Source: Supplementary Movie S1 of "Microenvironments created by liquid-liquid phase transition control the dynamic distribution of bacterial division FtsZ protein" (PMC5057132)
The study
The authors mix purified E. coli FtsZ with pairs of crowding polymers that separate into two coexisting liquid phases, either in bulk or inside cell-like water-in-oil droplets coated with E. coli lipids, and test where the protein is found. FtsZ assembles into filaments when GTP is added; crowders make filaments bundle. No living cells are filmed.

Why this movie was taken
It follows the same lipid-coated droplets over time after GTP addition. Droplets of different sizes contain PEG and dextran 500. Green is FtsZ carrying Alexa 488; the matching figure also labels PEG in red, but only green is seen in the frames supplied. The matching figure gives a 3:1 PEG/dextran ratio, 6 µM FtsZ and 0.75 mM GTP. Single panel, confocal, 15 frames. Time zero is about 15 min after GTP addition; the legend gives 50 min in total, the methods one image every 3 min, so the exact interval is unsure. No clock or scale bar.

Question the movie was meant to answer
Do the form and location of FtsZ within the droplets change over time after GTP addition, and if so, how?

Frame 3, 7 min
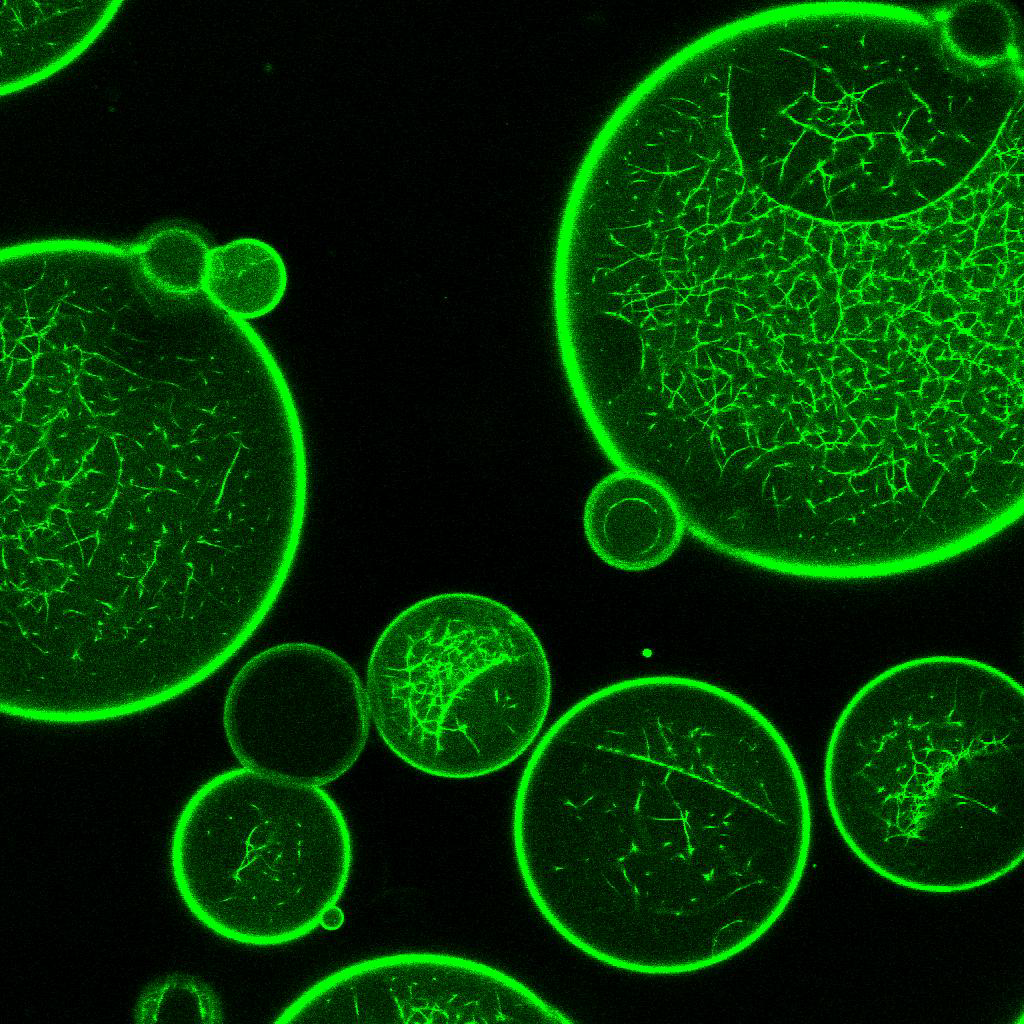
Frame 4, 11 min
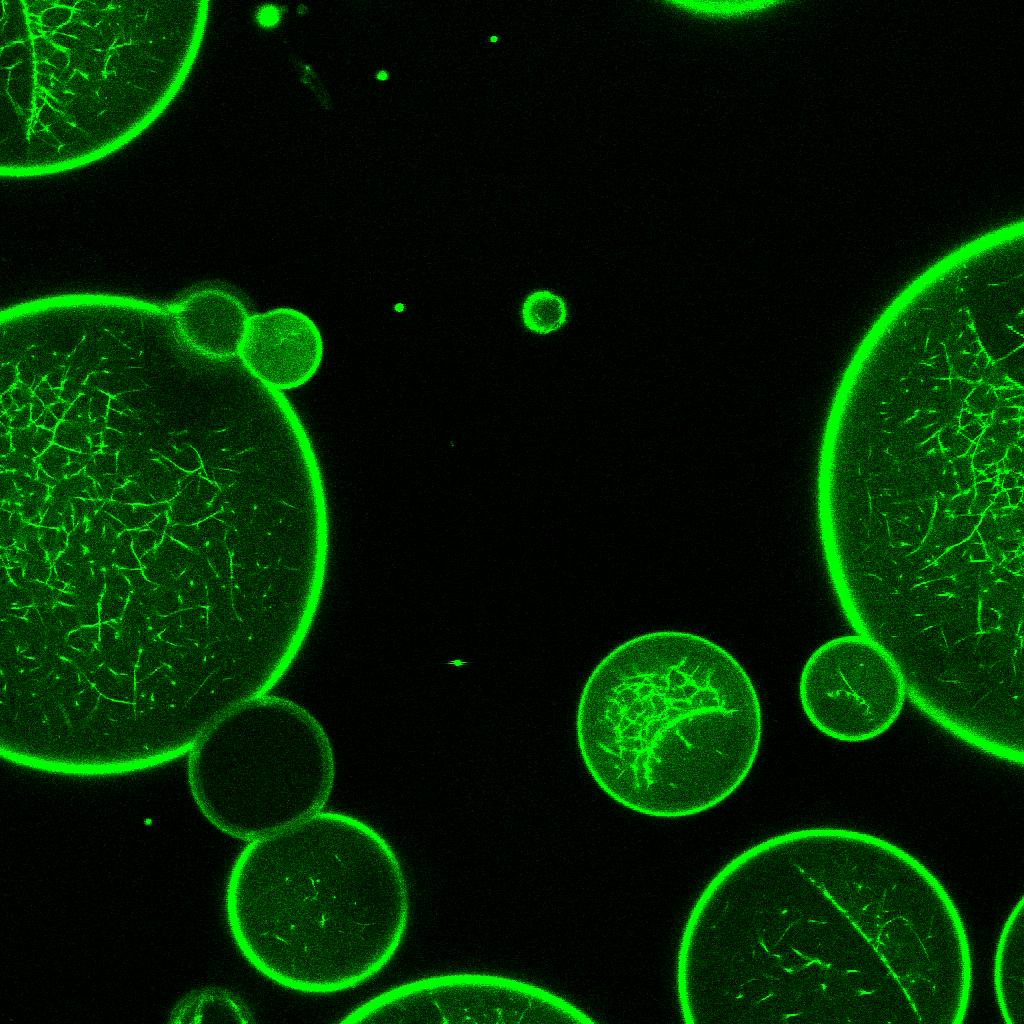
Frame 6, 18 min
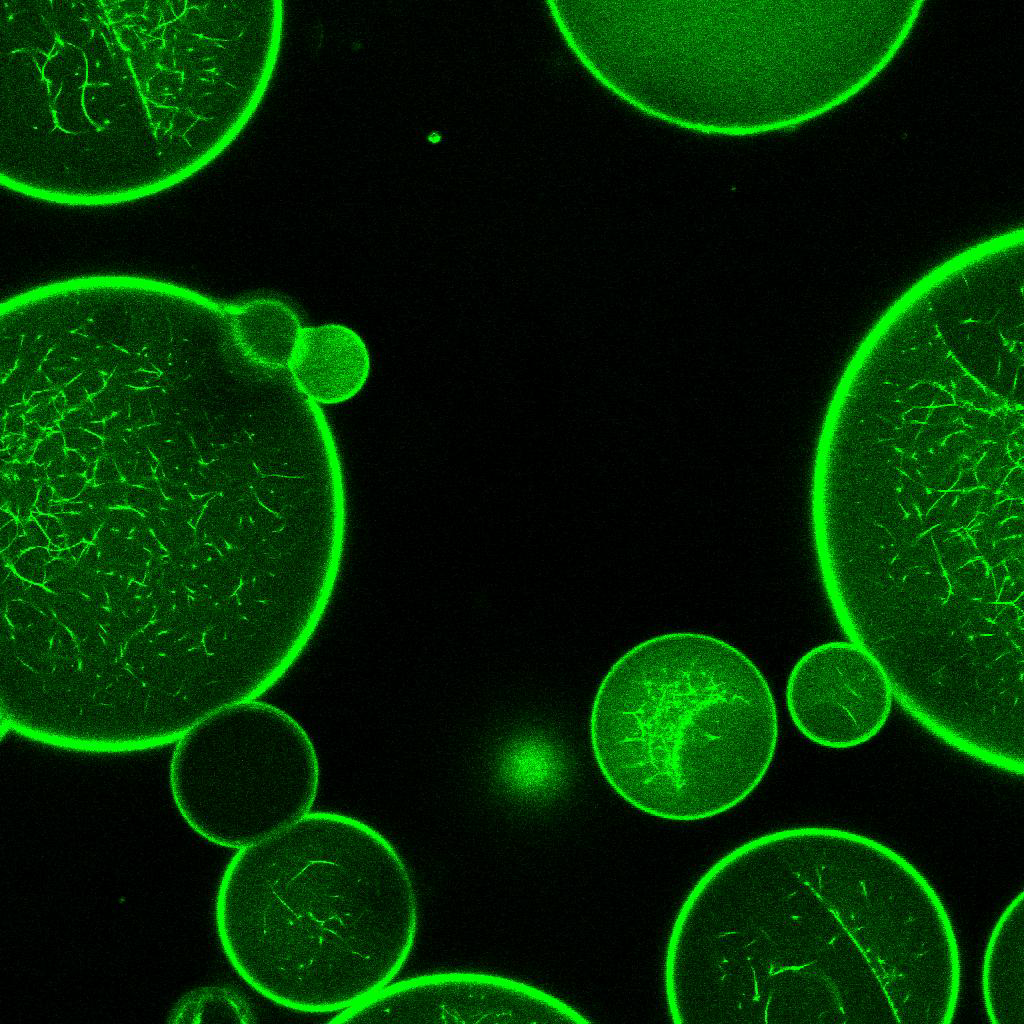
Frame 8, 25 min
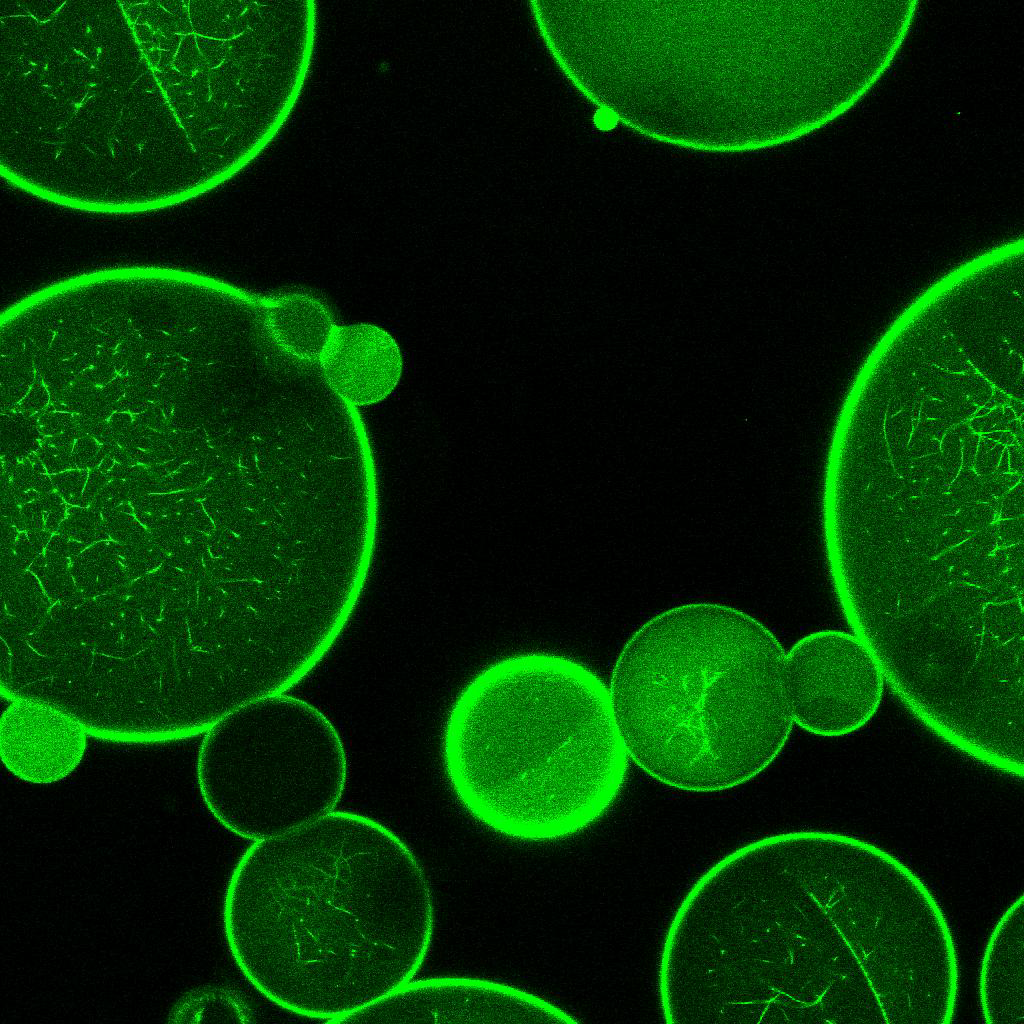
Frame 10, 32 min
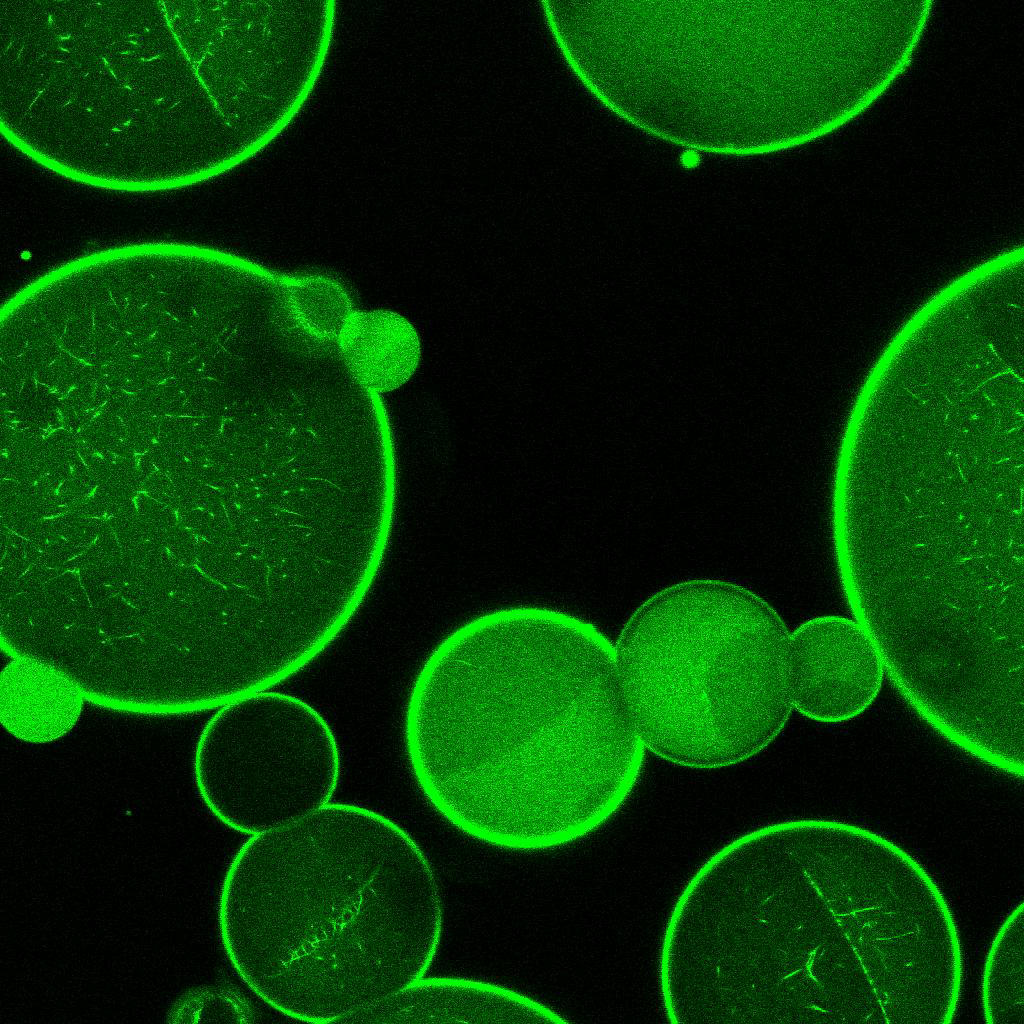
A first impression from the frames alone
FtsZ mesh is lost in spatial order, retreating to the liquid-liquid interface before vanishing. Seen: at nearly constant cross-section the broad mesh at 11 min becomes bundles gathered against the interface at 18-21 min, a few branches at 25 min, a narrow column on the interface at 29 min and a trace at 32 min. Uniform subunit loss would be expected to thin the mesh everywhere. Inference: adsorption at the interface slows filament turnover or keeps local FtsZ high, or bundles rooted there shorten from their free ends. The interface would then be a stabilising site as well as a place of accumulation.

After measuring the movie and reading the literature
FtsZ bundles at the liquid boundary fade slower
As their fuel runs out, bundles of the bacterial division protein FtsZ fade more slowly on the boundary between two liquids than in the neighbouring dextran-rich liquid, in 4 of 4 measured droplets of one movie, and they are the last to go in 3 of those 4.

FtsZ forms filaments while GTP lasts and falls apart when it runs out. The question was whether, in a two-liquid droplet, bundles vanish evenly or survive longest on the boundary between the liquids.

What cannot be tested comes first. Turnover and whole-droplet stacks over time, which any stabilisation claim needs, are not in these files. All time-lapse evidence is one field of one sample, in single planes.

What is seen: loss was slower at the boundary than in the dextran phase in 4 of 4 measured droplets, and boundary polymer outlasted all dextran polymer in 3 of 4. In the droplet named by the first reader the cross-section barely changes, and the median distance of bundles from the boundary falls from 29 px in frame 4 to zero in frame 9, while the available space stays at 34-35 px. Dimming the frame-4 bundles uniformly gives 24-31 px, and distance from the lipid wall does not explain the order alone. In the top-left droplet, boundary coverage holds from frame 6 to 10 (69 to 66%) while dextran falls by about two thirds. In the bottom-right, 42% of the boundary signal remains in frame 12 when far dextran is blank.

What went against it: in the large right droplet the boundary keeps 11% in frame 11, against 0-1.7% in dextran, but the short stretch in view is bare in frame 12 while some bulk bundles remain. PEG-side bundles survive to the end in the bottom-right droplet, and exceed the boundary in 2 of 5 planes of its S2 scan. The boundary is therefore not the only refuge. Boundary signal never rises in frames 4-10, so movement toward it, implied by "retreating", is not shown. The dimming test was run in one droplet only; the others start denser at the boundary.

In S2, a later scan of the same field, residual bundles favour the boundary over dextran in 2 of 2 droplets measured. This agrees but is not independent. The PEG/DNA movies do not test it.

The cause is open: adsorption, alignment, high local FtsZ, or shortening from free ends toward rooted bases all fit.

The paper reports boundary accumulation (Fig. 2; Fig. S10c) and departure on disassembly, and Fig. 7a shows this droplet, but it neither states nor plots the order. The nearest outside paper opened, on amyloid at PEG/dextran boundaries, concerns formation. What is left as new is the order of FtsZ loss, an expected kind of effect.

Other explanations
1. Boundary starts denser, so equal loss plus a visibility threshold leaves it last (15% as whole cause). For: in the other three droplets the boundary starts about 1.6 to 6 times denser, and the dimming simulation was not run there. Against: simulation in the chosen droplet; bands starting equal diverge; excess without threshold shows it in bottom-right.
2. Bundles move or the mesh contracts onto the boundary, then dissolve (15%, may add to retention). For: mesh margin recedes; bottom-left gathers a column in frame 9. Against: boundary signal does not rise in frames 4-10. Frames are too far apart to follow single bundles.
3. Erosion from the lipid wall, or free ends shortening toward rooted bases (20%, overlaps). For: outer mesh also recedes in large droplets; last branches touch the boundary. Against wall effect alone: ring control. Rooted shortening is not separable from retention.
4. Focus or rotation (5% as whole cause). For: the boundary rotates and new droplets enter the plane. Against: stable radius, both phases in section, diffuse signal rising. It may explain bottom-left, which is not counted.

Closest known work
Nearest: PMC5057132 (source, opened): same droplet, GTP-dependent boundary accumulation, loss on GTP depletion. Left as new: the order of loss, slower at the boundary than in dextran.
PMC11774873 (opened, passages): amyloid formation accelerated at PEG/dextran boundaries, attributed to depletion interactions; cites bundled F-actin there (Nakatani 2018, not opened). Same: boundary favours assembled protein. Differs: formation, other proteins, no disassembly order.
PMC9670838 (opened, passages): FtsZ fibres with SlmA and condensates reassembling after GTP depletion at lipid surfaces; no liquid-liquid boundary order seen.
PMC4423959 (opened, passages): lifetime of FtsZ bundles in vesicles, shortened by SlmA; no two-liquid boundary.
PMC4752323 (abstract only): inert crowders give bundles with slow depolymerization.

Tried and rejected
Uniform loss with a detection threshold (simulated in one droplet, rejected). Lipid-wall distance as sole cause. Bleaching. Automatic boundary fits failed in frames 1-3, replaced by hand-guided curves. A check returned no output; redone in checks. A check, a first measurement of the large right droplet and S2, is discarded: the line sat several px inside PEG and the phases of one S2 droplet were swapped; read as printed, it put most signal beside the boundary, not on it. A check refitted it and the pictures were checked. Large left droplet has no clear boundary in the movie plane. Bottom-left agrees by eye but may be rotating; not counted.

